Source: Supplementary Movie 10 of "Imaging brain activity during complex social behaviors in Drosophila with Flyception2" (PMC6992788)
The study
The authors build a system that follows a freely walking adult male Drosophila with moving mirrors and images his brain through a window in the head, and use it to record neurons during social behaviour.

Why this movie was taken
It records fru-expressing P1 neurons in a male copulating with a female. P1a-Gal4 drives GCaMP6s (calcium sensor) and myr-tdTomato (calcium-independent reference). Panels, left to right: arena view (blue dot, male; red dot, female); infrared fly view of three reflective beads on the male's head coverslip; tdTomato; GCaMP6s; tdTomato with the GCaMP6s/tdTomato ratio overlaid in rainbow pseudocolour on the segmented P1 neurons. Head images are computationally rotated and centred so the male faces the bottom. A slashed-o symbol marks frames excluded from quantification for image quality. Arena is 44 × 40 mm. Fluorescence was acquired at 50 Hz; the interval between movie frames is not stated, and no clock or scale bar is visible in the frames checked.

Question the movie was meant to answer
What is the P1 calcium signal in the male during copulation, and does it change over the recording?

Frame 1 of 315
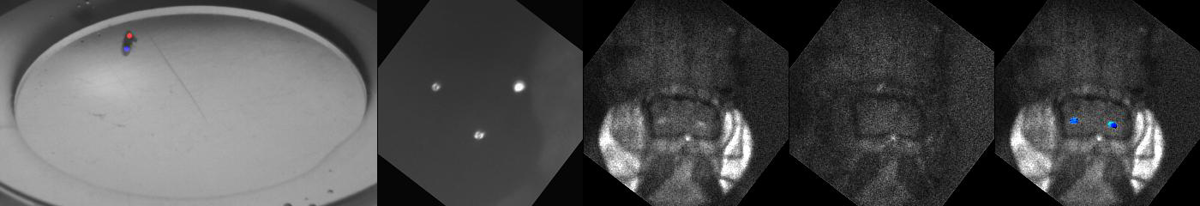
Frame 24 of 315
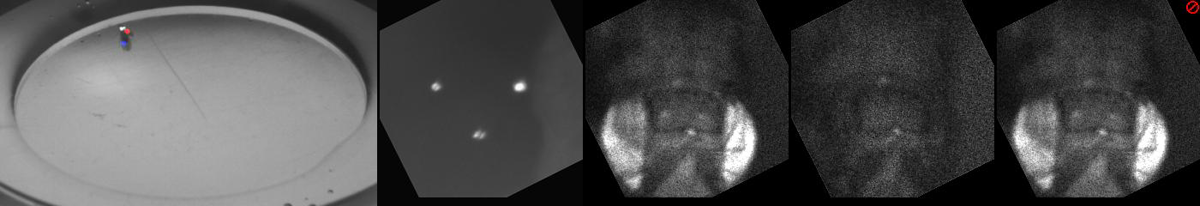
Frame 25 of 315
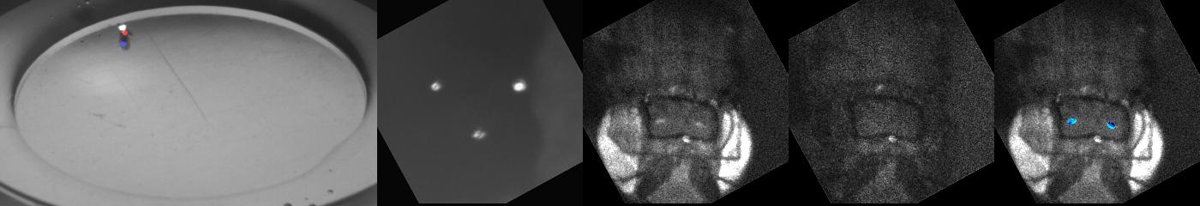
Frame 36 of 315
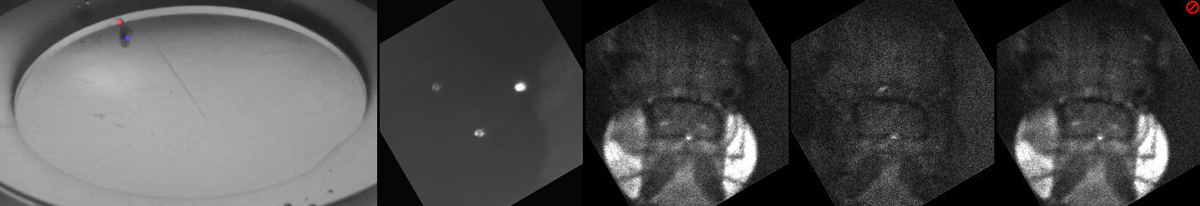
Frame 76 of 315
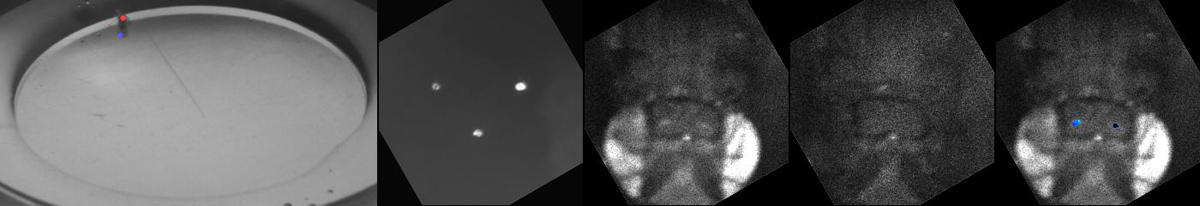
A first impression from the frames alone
P1 stays at unstimulated-looking calcium during continuous contact with the female. Seen: every scored ratio is in the low part of the scale. tdTomato reveals P1 while GCaMP6s shows no matching spot, with the pair both moving and still. Established: female contact cues can excite P1, and GABAergic mAL neurons can inhibit it. Inference: the male is touching a strong P1 stimulus, so quiet P1 suggests that copulation gates or inhibits the input, or that the mating posture removes the contact and visual cues. The movie alone cannot separate these from weak GCaMP6s expression.

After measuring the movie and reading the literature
Courtship neurons stay quiet while the male mates
In one 6-second film of a mating male fly, the brain cells that drive courtship look as quiet as in a male on his own and far quieter than in films of courtship or of renewed interest after mating, which the authors already report as a main result.

P1 neurons are male-specific cells that start courtship, and touching a female excites them. The first reader noticed that P1 calcium looks low in a male in continuous contact with a female during copulation. That is correct in this clip, and it is a headline of the source paper.

Two tests cannot be run here. No GFP control in copulation is supplied, so the mounted posture is not controlled exactly, and nothing was activated or silenced, so the cause is untested. Only one P1-copulation movie, 6.3 s of one male, is available.

I measured green over red in the segmented neurons, less a surrounding ring, as the paper does. None of 288 scored frames reached the courtship median, against 190 of 380 in courtship, 80 of 210 after copulation and 0 of 263 in the single male. The smoothed ratio stays at 0.17-0.20, against peaks of 0.75 in courtship and 0.73 afterwards. A rise of 5% of the courtship peak would have been found in 98% of trials, one of 2% in only 29%; none was seen.

A weak sensor is unlikely. Bead geometry agrees across the four P1 GCaMP movies and differs in two other flies, which fits the paper's statement that the same flies were followed, and green is strong in two of those movies. Bleaching does not fit the high signal after copulation.

Optics deserve more caution. In copulation the P1 spots lie 20 px from a head landmark, against 36-40 px otherwise, so the head is tilted, and GFP alone can swing about 1.5-fold. But spot spacing and tdTomato contrast are kept, the ratio is stable through the clip, and mAL GCaMP6s is visible in another copulating male. I put real low P1 calcium at 0.88. A small green excess remains, so 'near single-male level' is right and 'silent' is too strong.

Why P1 is quiet is inference. mAL can inhibit P1 and the authors propose it, but their mAL median in copulation looks close to that in single and courting males. Lost sensory drive in the mounted posture is as open. Hence 'partly supported': quiet P1 is seen, its cause is not.

The paper states the result in its abstract, calls it striking despite physical contact, cites this movie and plots 18 copulation recordings. My searches found no other paper recording P1 in copulating males. Nothing in the observation is left as new.

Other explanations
1. Weak or failed GCaMP6s. For: no green spot above the local background peaks in Movie 10. Against: marker-matched Movies 9 and 11 reach 0.75 and 0.73. Probability 0.02.
2. Optical effect of tilt or focus. For: spots are 20 rather than 36-40 px from the anterior dot, and no GFP-in-copulation control is supplied; GFP ratio can swing about 1.5-fold. Against: spot spacing and red contrast are kept, the ratio is stable over five segments of the clip (0.181-0.206), mAL GCaMP6s is visible in another copulating male (1 of 1 movie), and a 1.5-fold swing is below the roughly 2.5-fold median and 4-fold peak difference. Probability 0.08, with a different structure segmented included.
3. mAL GABA inhibition as main cause. For: mAL is GABAergic and hyperpolarises P1 (PMC4695383); mAL signal is present in Movie 13 (0.72). Against: in Fig. 3e, read by eye, the copulation median (about 70%, n = 8) is close to single (about 65%, n = 4) and courtship (about 70%, n = 23); no manipulation. Probability 0.25.
4. Less sensory drive when mounted. For: P1 rises around approach and contact (Fig. 2c). Against: the paper stresses that physical contact persists; not tested either way. Probability 0.35.
5. Adaptation after courtship. For: P1 falls between bouts in Movie 9. Against: it is active again with the same female afterwards. Probability 0.15.

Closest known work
PMC6992788 (opened): the same finding with this movie as its example; nothing is left as new in the observation, and the mAL idea is theirs.
PMC4695383 (opened, passages): female contact cues drive P1 and mAL inhibits it through GABA; no copulation recording in passages read.
PMC5114013 (opened, passages): abdominal dsx circuit controls copulation; no P1 imaging in passages read.
PMC11485238 (opened, passages): 5-HT inhibits P1 and copulating males ignore visual threats; no P1 recording in copulation in passages read.
PMC12483593 (opened, passages): SIFaR in mAL affects mating duration; no P1 imaging in copulation in passages read.
PMC6721794 (abstract in search only): NPF neurons connect with P1 and regulate courtship drive.

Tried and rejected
Pseudocolour decoding with a jet map fitted poorly (colour error about 0.2); raw grey levels used instead.
First injection test had no false-positive control; replaced by a check.
Looked for drift or transients, including the turn (frames 86-112) and the bead blur (300-315): none beyond noise.
Frame-wise Mann-Whitney values treat linked frames as independent and are not used; Movie 10 versus Movie 8 is not interpreted.
Red bleed-through: eye pixels read 245 in red and 46 in green, so small, but not excluded for the residual green excess.
Movies 8, 9 and 6 were decoded at every second frame, so their counts are of decoded frames.

